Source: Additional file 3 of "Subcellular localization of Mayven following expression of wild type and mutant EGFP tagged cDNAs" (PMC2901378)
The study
The authors express EGFP-tagged Mayven, an actin-binding BTB-BACK-Kelch protein, and a panel of domain mutants in cultured neural cells, to ask which parts of the protein affect where it goes in the cell.

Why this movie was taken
It is one of three time lapses of transiently transfected O2A-cmyc cells, a c-myc-immortalised rat oligodendrocyte precursor line on poly-L-lysine-coated glass. The others show EGFP alone and wild type Mayven-EGFP. Here the cells express a mutant Mayven-EGFP: the caption says SH3 mutant, the text says pΔFYN (Fyn Kinase binding domain, which includes the SH3 motif, deleted). Bright signal should be the EGFP-tagged mutant protein; fainter grey relief is probably untransfected cells or debris in transmitted light, but this is not stated. Single greyscale panel. Images were taken every 3 min over 18 h; the text also says the recordings are selected images 5 min apart, so the interval between these 45 frames is unsure. No clock or scale bar is visible in the frames supplied.

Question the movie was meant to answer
Where in the cell is the mutant Mayven-EGFP over time, and what do the cell's shape and processes do?

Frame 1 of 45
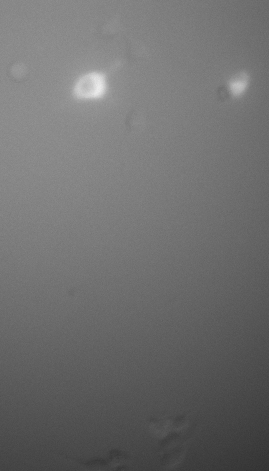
Oligodendrocyte precursors explore their surroundings with a few slender processes, which extend and retract as actin and microtubules are remodelled. Mayven is thought to contribute to this: its Kelch repeats bind F-actin, its BTB domain lets it pair with partners, and other work links it to Fyn, a Src-family kinase involved in process outgrowth in this lineage (PMC3931761). This mutant lacks the Fyn-binding region, so the movie asks whether Mayven can still reach the processes, and how the cells behave while expressing it. With one well-seen cell, behaviour here cannot be pinned on the deletion.

At the start, two cells express the protein strongly. The larger one holds most of its mutant Mayven-EGFP in the cell body cytoplasm, forming a ring around a dimmer oval that is probably the nucleus. In the companion movies, wild type Mayven-EGFP leaves a similar dim oval, while an unclipped cell with EGFP alone shows none, so the fusion protein probably stays largely out of the nucleus, with or without the Fyn-binding region. The ring is thicker and brighter on one side, probably because the nucleus sits off-centre and leaves more cytoplasm there. From that side the cell sends out one short, faint process, so some protein does enter it; its dimness may simply reflect its thinness in widefield imaging. The cell body is compact and angular, and the second cell is small, with no clear process.

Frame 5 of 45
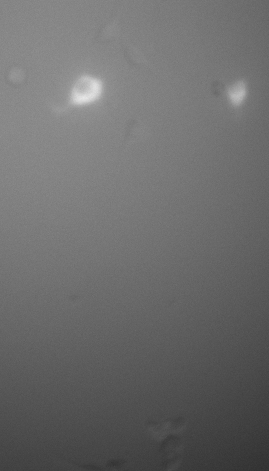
The larger precursor has swapped one process for another on roughly the opposite side of its body. The first process fades to near invisibility over the next two frames, probably by retracting. A short, bright stub then tapers out of the cell body, and by now it is longer, thinner and dimmer. Such a switch probably means that actin and microtubule support was lost at the old site and protrusion built up at the new one, as precursors do when they sample new directions. The body itself barely travels relative to its surroundings.

Mutant Mayven-EGFP fills the new process from its first appearance, so the deletion does not bar entry, though passive filling by cytoplasm would look the same. The thick cytoplasm now extends around toward the new process's base, with the dim nucleus pushed to the far side, which supports the off-centre nucleus reading. The smaller cell also keeps its protein toward one end, which is becoming pointed.

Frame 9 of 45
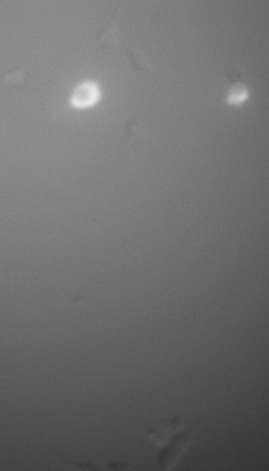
The larger precursor gives up its second process too and becomes compact. The process dims in place, shrinks to a pointed corner as a blunt opposite corner briefly pushes out, and then both are gone, leaving a squarish and then smooth oval body. The trial extension probably never gained enough adhesion or microtubule support to persist, so contractile actin drew it back. A faint haze remains on that side, so a very thin remnant or a new start cannot be excluded.

Mutant Mayven-EGFP leaves no bright tip or patch behind, as expected if it returns with the cytoplasm. It now forms a more even, closed ring, probably because the nucleus sits more centrally in the rounded cell.

The smaller cell also loses its pointed end and broadens, its protein concentrated in a band beside a dimmer zone, perhaps its nucleus. A faint, probably untransfected neighbour turns from round to angular, so shape changes here are not confined to strong expressers.

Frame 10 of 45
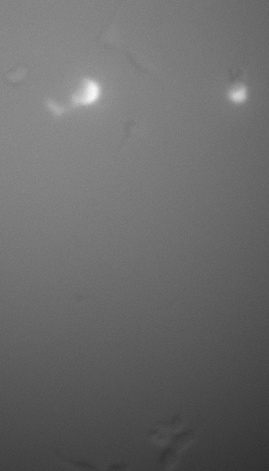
The larger precursor extends again from the side where its last process disappeared, and this process has a different form: a thin, faint stalk ending in a broad pad set crosswise to it. Such a pad resembles the flattened, growth-cone-like tip precursors use to explore, where branched actin probably spreads the membrane and new adhesions hold it. It lies where the haze was in the previous frame, so that haze was probably a thin remnant or early start, and my account of complete withdrawal was probably too strong.

Mutant Mayven-EGFP reaches the pad, so losing the Fyn-binding region does not keep it from the far end of a process. The pad outshines its stalk, but greater width or thickness could explain this without tip enrichment. Most protein now forms a crescent on the body's opposite side, probably because the nucleus has shifted or the cell has thickened there.

The smaller cell becomes rounder and more compact, without a clear process.

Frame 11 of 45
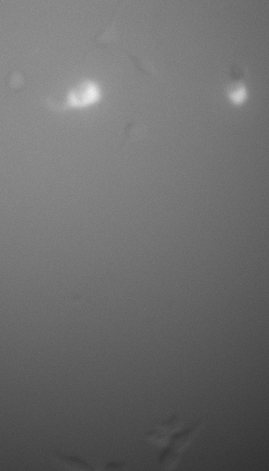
The larger precursor pulls back most of its pad within a single frame interval, so this tip too was short-lived. Only a faint, curved wisp remains where the stalk and pad lay, while the cell body gains a bright lobe at the process base. Contractile actin probably drew the pad's cytoplasm back as its adhesions gave way. Alternatively, the pad may have thinned into a flat sheet too dim to see, while cytoplasm gathered at its base for another extension.

Mutant Mayven-EGFP follows this redistribution: the one-sided crescent becomes two unequal lobes joined along one edge, with a dimmer notch between them that is probably part of the nucleus. The body's far edge hardly moves, so the cell has filled out toward the process rather than migrated. No bright patch stays behind at the old tip, which weakens the case for stable tip anchoring and fits protein moving with the cytoplasm.

The smaller cell stays compact, and a faint neighbour rounds up.

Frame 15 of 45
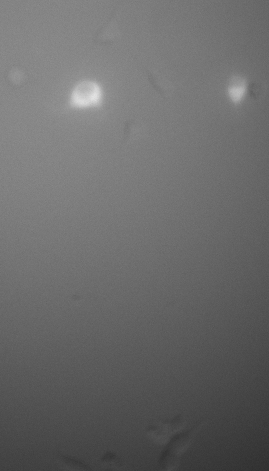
The larger precursor finishes withdrawing its third process and settles into a compact form, without sending out another of any length. The wisp shortens and fades over the first two frames as the two lobes merge into an oval ring. This favours retraction over cytoplasm gathering for a new extension, though a trace of haze at the old base could still be a thin remnant. The body then changes from oval to dome-shaped, with one straight edge and a faint, short flare at each end of it. Adhesions at these two corners may be holding the membrane while actin cables between them pull the edge straight.

Mutant Mayven-EGFP collects in a thick crescent along that straight edge, and the dim oval lies on the opposite side. The lobes closing around this oval support reading the earlier notch as nucleus. The protein shows no distinct patch at either corner.

The smaller cell again tapers to a point, with its protein mostly toward that end, so it is still changing shape without making a clear process.

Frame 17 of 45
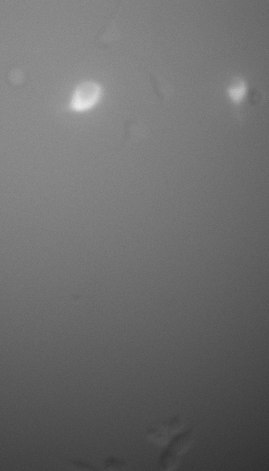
The larger precursor gives up one of its two corners and polarises toward the other. The straight edge between them first bows slightly as the ring closes around the dim oval, and within the next frame the body becomes a slanted oval, narrowed at the remaining corner. Adhesion at the lost corner probably failed, letting cortical tension round off that side while the other still held. A faint haze beyond the retained corner could be a thin sheet or an early process, but out-of-focus glow would look similar.

Mutant Mayven-EGFP is now brightest at this narrowed end, with the probable nucleus at the opposite end. The protein therefore still gathers where the cytoplasm is probably thickest, which gives no clear sign of selective recruitment to the corner.

The smaller cell now shows a faint streak running out from its pointed end, probably a thin process. A weaker trace lay off the same end around frames 5 and 6, so this may be a second attempt from one site. If so, its taper was the base of an extension, and some mutant protein has entered it.

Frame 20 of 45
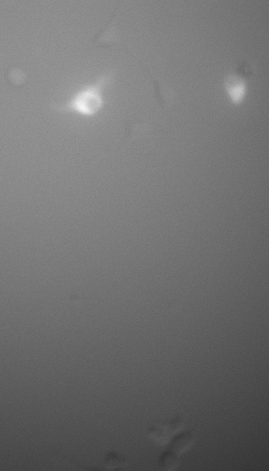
The larger precursor becomes bipolar, keeping one process while sending out another from roughly the opposite side, the form O2A progenitors often take in culture. The retained corner first draws out into a tapering process, so the haze there was probably its early start. This process then thins to a stalk with a faint terminal pad. The pad is lost by the next frame, but a thin, dim process persists as the broader second one emerges. The first process has probably kept enough adhesion or microtubule support to survive losing its pad, and pull from two ends may help hold the body in place.

Mutant Mayven-EGFP enters both processes without a distinct bright tip. In the body, it shifts from the first process's base to the upper rim, then forms a thick-sided ring around a smaller dim oval, probably as the nucleus and cytoplasm rearrange.

The smaller cell's faint streak fades away, so any process was brief, though its body remains tapered.

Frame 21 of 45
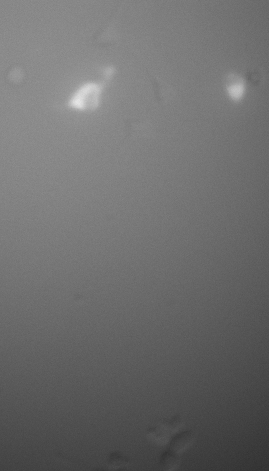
The larger precursor commits more of its cytoplasm to the end of its newer process while its older one almost disappears, so the bipolar form was brief or is now very unequal. The newer process reaches about as far as before, but its tapering shaft has narrowed to a faint stalk ending in a rounded swelling. Cytoplasm has probably moved outward into a spreading, growth-cone-like tip, as with the earlier pad, although the tip could also be rounding up as the stalk thins before retraction. The body's underside flattens and draws slightly toward this process, perhaps because the tip is adherent enough to pull on it.

Mutant Mayven-EGFP is brighter in the swelling than in the stalk, but greater thickness could explain this. In the body it arches over the probable nucleus and remains brightest near the fading process's base, so the body's brightest pool does not follow the newer process.

The smaller cell becomes slightly more compact.

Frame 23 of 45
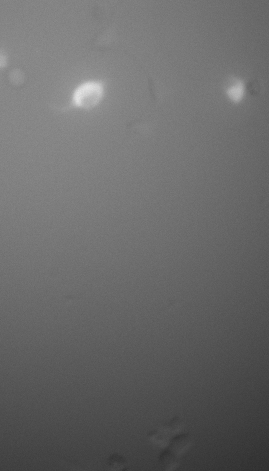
The larger precursor loses its newer process and keeps or regrows the older one, reversing the balance I described. The swelling is gone within one frame, leaving only a slight haze, as the body's upper side bulges toward the lost process. Its contents were probably pulled back by contractile actin once tip adhesion failed, so the swelling now looks more like a tip rounding up before retraction than a lasting commitment of cytoplasm. The older process meanwhile reappears as a faint, thin strand and becomes clearer as the body rounds into an oval. It was probably persisting below detection, although regrowth from the same site is possible.

Mutant Mayven-EGFP forms a thick arch from this strand's base around the probable nucleus, spread more evenly than before. The strand itself stays dim, without tip enrichment.

The smaller cell becomes more angular. Another bright object, perhaps a third expressing cell, enters at the edge of view.

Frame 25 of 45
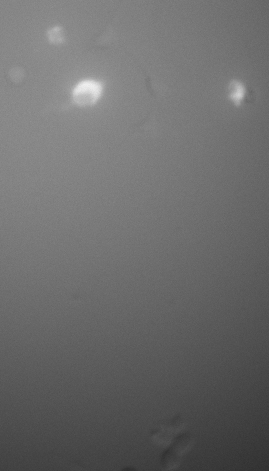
The larger precursor keeps its older process while rearranging its interior, and the pattern of mutant Mayven-EGFP changes as it does. The limb of the bright arch at the process's base dims first, then the thickest band settles along the body's far side, leaving the probable nucleus beside the process. Nuclear movement or cell rotation, driven by microtubule motors or actomyosin, could displace cytoplasm this way. The faint strand persists throughout, so it does not need the brightest pool at its base, and the protein again seems to follow cytoplasmic thickness rather than the process.

The smaller cell broadens irregularly, then narrows into an elongated form with uneven bright lobes, so its cortex remains active without making a clear process.

The third object is now fully in view, probably a rounded, weakly expressing cell. It moves by more than a cell width per frame without a visible leading process, which could be migration or drift of a loosely attached cell; the uncertain frame interval prevents a speed estimate.

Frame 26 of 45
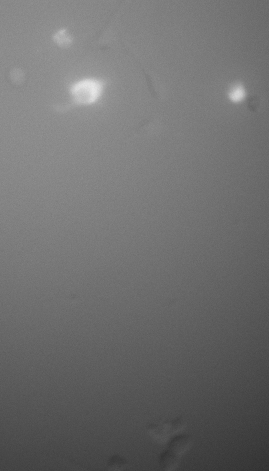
The larger precursor renews growth at its older process, which broadens within one frame from a barely visible streak into a thin connection with a wider, faint pad at its end. This favours a persistent process that can re-expand over repeated withdrawal and regrowth. Branched actin is probably spreading the tip on new adhesions, although the membrane could also have thickened or come into better focus.

Mutant Mayven-EGFP enters the pad, but the pad stays far dimmer than the body, so there is still no sign of tip enrichment. The thick band swings around the probable nucleus onto the body's flank away from the process. The new growth therefore does not draw the main pool toward it.

The smaller cell pulls its uneven lobes into a compact, rounded form, probably by cortical contraction. The third cell shifts toward the larger one by less than half its width, a slower step than before, and is irregular rather than round, which makes simple drift less certain.

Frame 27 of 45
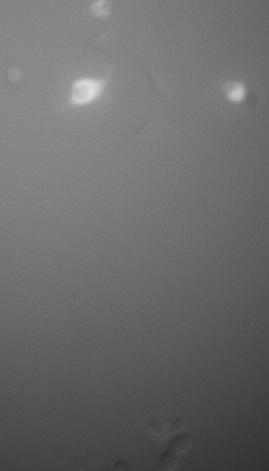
The larger precursor shifts its protrusive effort to the opposite pole. Within one frame its older process loses the pad, leaving only a trace of haze, while the far end of the body draws out into a tapered corner that continues as a faint, thin process. Tip adhesion probably failed on one side as actin-driven protrusion built up on the other. The body becomes lemon-shaped between the two poles with little net travel, so the pad's re-expansion was another brief trial, and the older process may still persist below detection.

Mutant Mayven-EGFP now surrounds the probable nucleus more completely and stays thick on the side of the new process, where it was already concentrated. Cytoplasm gathered there may have fed the extension, but earlier processes grew away from the main pool. The new process is dim, without tip enrichment.

The smaller cell pushes out a faint, short flare beside its bright mass. The third cell jumps more than its own width, away from the larger one, making drift plausible again.

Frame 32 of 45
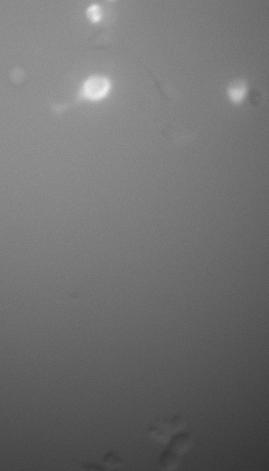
The larger precursor abandons its newest process and returns to its older one while its body shifts modestly the other way. The newest process vanishes within one frame, its corner rounds off, and the body then tapers toward the older side, where a faint stalk and pad become visible. The pad lies where haze remained earlier, supporting persistence below detection. Its tip probably stayed anchored as the body moved about a third of its width away, leaving a longer link; branched actin may also be re-expanding it.

Mutant Mayven-EGFP enters the dim pad, but most forms a closed ring around the probable nucleus, thickest on the side away from the process. Its brightest pool briefly turned toward the process base as the body tapered, then moved back, as expected of rearranging cytoplasm.

The smaller cell narrows to a blunt point but makes no process. A bright two-lobed cell appears and first jumps about two of its own widths, then much less, so it is probably loosely attached. It is most likely a fourth expressing cell, because it carries about twice the total signal of the third cell, and another fluorescent object, probably the third cell, still shows at the edge of view beside it.

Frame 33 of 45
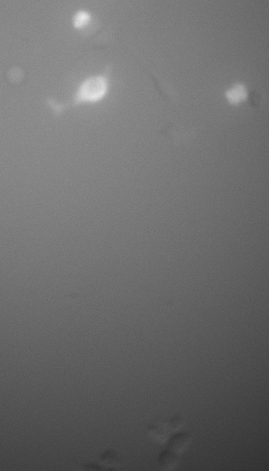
The larger precursor becomes bipolar again, keeping its older process while a short, faint one emerges from nearly the opposite pole. This time the older tip stays extended and remodels: its compact pad opens into a bent, V-shaped form with an arm reaching outward and across the stalk. Branched actin is probably spreading the tip in two directions, a possible start of branching, although one sheet folding or thinning unevenly could look similar. The body narrows at both process bases and hardly travels relative to its neighbours, as expected if adhesions at the two ends balance their pull.

Mutant Mayven-EGFP enters the arm and the new process, both still much dimmer than the body. Its thickest band runs along one flank into the older process's base, while the probable nucleus lies toward the new one, so again a process starts away from the main pool.

The smaller cell loses its blunt point and becomes broader and angular. The two-lobed object jumps again and now looks compact, still consistent with loose attachment.

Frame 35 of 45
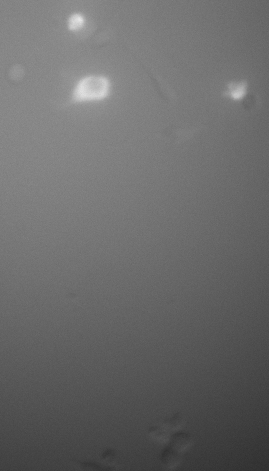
The larger precursor withdraws from both ends, so its second bipolar phase was also brief. The newer process and the V-shaped tip disappear within one frame, leaving the older process as a dim, tapering tail that then shortens to a faint wisp. The possible branch I suggested was therefore not stabilised, perhaps because its adhesions failed before microtubules entered. Contractile actin probably drew the contents back, as the body broadens from a spindle into a slanted four-sided form. It remains drawn out at the older process's base, so some attachment there may survive.

Mutant Mayven-EGFP leaves no bright remnant at the lost tips. It fills a broad ring, thickest at the older process's base, while the probable nucleus lies toward the opposite end, as expected if returning cytoplasm collects there.

The smaller cell becomes cup-shaped with short points, its protein concentrated on one side. The formerly two-lobed object now shifts only a fraction of its width per frame, so it may be better attached than I suggested.

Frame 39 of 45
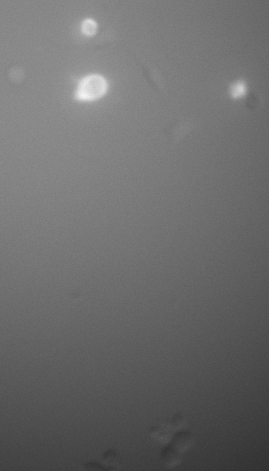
The larger precursor makes one more short-lived extension, away from its older process, and then becomes compact. One edge first bows inward between two corners, as expected if adhesions hold the corners while cortical actin pulls between them. The body then rounds as a faint, thin stalk with a small pad appears at the opposite pole. The pad is gone a frame later, leaving a tapered corner that is also absorbed, probably by contraction after tip adhesion failed. The older process's base stays pointed, so some attachment probably survives, and a faint new spur appears beside it.

Mutant Mayven-EGFP reaches the pad only dimly. The ring brightens, and the cell's total signal has risen by about 15% while its outline covers almost the same area and the other expressing cells do not brighten. Thickening alone would redistribute signal rather than add it, so the cell has probably accumulated protein, although a change in focus or in EGFP brightness could contribute. The ring ends brightest at the older base, away from the nucleus.

The smaller cell loses its points and becomes compact. The formerly two-lobed cell now shows a ring around a dim centre, supporting a rounded expressing cell; its small shifts fit loose but real attachment.

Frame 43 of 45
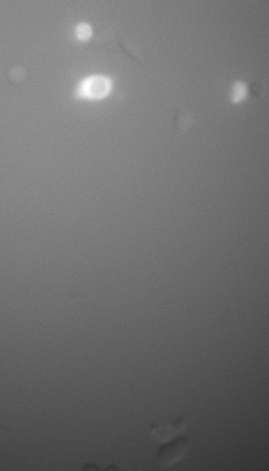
The larger precursor briefly lets go of its pointed older base, then rebuilds it, with a short trial at the opposite pole in between. The point and its neighbouring spur are first absorbed as the body becomes blunt, so the spur was transient. A faint, thin process then appears at the opposite pole while haze returns at the older base. That base grows into a clear taper as the new process fades, then partly shortens. A faint patch meanwhile appears off the other shoulder of that pole, possibly a second small trial. Repeated growth from one place suggests that some adhesion or cytoskeletal support remains at the older base, though chance regrowth is possible.

Mutant Mayven-EGFP moves from the older base into an arch over the probable nucleus, then back to a thick band between nucleus and taper. The band is brightest beside the nucleus and dims toward the tip, again suggesting cytoplasmic thickness rather than tip recruitment. The cell's total signal keeps rising.

The smaller cell briefly puts out a pointed flare, compacts, then elongates. The rounded, formerly two-lobed cell loses its dim centre, probably by turning or shifting focus.

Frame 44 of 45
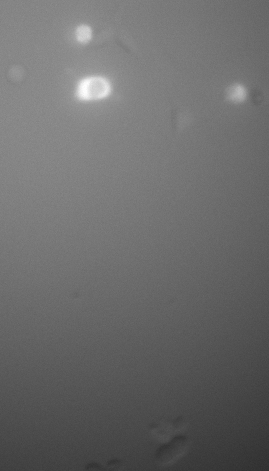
The larger precursor absorbs its rebuilt taper within one frame, leaving a blunt, broad end where the older process usually regrows. Contractile cortical actin probably pulled the taper in as its tip adhesion gave way, while the body stayed in place. A very faint patch now lies a short distance beyond the upper shoulder of this end. It could be the pad of a new process whose stalk is too thin to see, but no link to the body is visible. Faint haze persists off the opposite pole, where the small patch lay a frame earlier rather than where the last thin process grew, so that second trial may be only partly withdrawn.

Mutant Mayven-EGFP moves with the cytoplasm: its bright band widens to fill the blunted end, and a thinner rim encloses the probable nucleus, still toward the opposite pole. No bright spot marks the lost tip, again giving no sign of tip anchoring.

The smaller cell rounds up from its elongated form, with a faint flare on the side facing the larger cell. The rounded, formerly two-lobed cell stays round and nearly still.

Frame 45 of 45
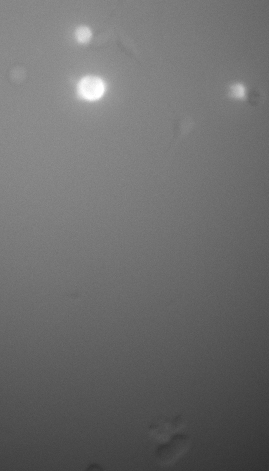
The larger precursor ends the movie by rounding up, its roundest and brightest form in a long while. Its two ends draw together within one frame, mostly by the pole opposite the older process pulling in, while the older side stays nearly in place. Cortical actomyosin has probably contracted after adhesions weakened. Animal cells also round by cortical contraction as they enter mitosis (PMC7423972), and detachment is another possibility, but the movie stops too soon to tell. The separate faint patch gives way to slight haze nearer the body, so a new process remains unproven.

Mutant Mayven-EGFP brightens throughout the body. Part of this frame's rise fits a thicker, smaller outline, but the cell's total signal is now at least a third above that at frame 35, without brightening in its neighbours, so it has probably also accumulated protein. Cytoplasm above and below the nucleus would explain why the dim oval almost disappears, though nuclear entry or envelope breakdown cannot be excluded. The brightest crescent is now opposite the older process.

The smaller cell becomes more compact and the rounded one is unchanged. Across the movie, the mutant protein enters processes but its clearest pads reach only about a third of body brightness. In the wild type movie, tips repeatedly match a body bright enough to clip, so tip enrichment looks weaker here, but this compares single cells at different contrast.

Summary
Oligodendrocyte precursors explore by building and withdrawing processes, as actin pushes and contracts, adhesions hold or fail, and microtubules stabilise some extensions. Mayven binds actin and may help link this remodelling to Fyn. With the frame interval uncertain (3 or 5 min, or more if 45 frames span 18 h), frame numbers are the safest times.

The larger cell swapped its first process for another by frame 5, was compact by frame 9, and briefly made a padded process at frame 10. It stayed compact through frame 15, then was briefly bipolar at frame 20. From there it repeatedly regrew or re-expanded an older process, with trials at the opposite pole, and became bipolar again at frame 33. It withdrew both ends by frame 35 and continued short trials until it rounded and brightened at frame 45. Nearly all its processes arose from two opposite sites, and its body travelled little. Mutant Mayven-EGFP mostly redistributed around the probable nucleus, and the cell's total signal rose by at least a third after frame 35. The smaller cell kept changing shape with little process growth.

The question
The movie answers the question partly. Mutant Mayven-EGFP stays mainly in the cell body, in a ring or crescent around a dim probable nucleus (frames 1, 15, 25). Wild type Mayven-EGFP shows a similar dim oval and EGFP alone does not, which supports nuclear exclusion that survives the deletion. The mutant enters processes and terminal pads (frames 5, 10, 20, 33). The clearest pads are about twice as bright as their stalks but reach only about a third of body brightness. In the wild type movie, tips are often several times brighter than their shafts and match a body that clips the display; with EGFP alone, most pads are near their shafts in brightness, though a few outshine a thin stalk. Tip enrichment therefore looks weaker in the mutant than in wild type. The processes here are also short-lived, whereas the wild type cell keeps long ones and the EGFP cell keeps branched ones in view throughout. Each movie shows one main cell, at different contrast and image scale, so more cells are needed before blaming the deletion, and weak enrichment could be missed.

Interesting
1. The larger cell extends again and again from the same two opposite sites (one in frames 4, 10, 18, 26 and 33; the other in frames 1, 20, 27, 33 and 37). Surviving adhesions or a cytoskeletal bundle could fix this axis. Confidence is high for the repeated sites and moderate for a lasting structure, because a thin process may have persisted unseen. Membrane, paxillin and microtubule markers could test this.

2. The brightest cytoplasmic pool and probable nucleus change position without consistently predicting where a process grows (frames 15, 25, 33). Nuclear movement or whole-cell rotation could be uncoupled from protrusion. Confidence is moderate for the redistribution and low for the cause. Nuclear and centrosome labels in three dimensions, with myosin or dynein inhibition, could separate these.

3. The larger cell's total signal climbs from about frame 36, before it rounds and almost loses its dim oval at frame 45, while its neighbours do not brighten. It could be accumulating protein and then entering mitosis or detaching, perhaps from stress. Confidence is high for the rise and the rounding, but low for their cause. Longer recording with a chromatin marker, a cell-death dye and an inert volume marker could distinguish these and correct for thickness.

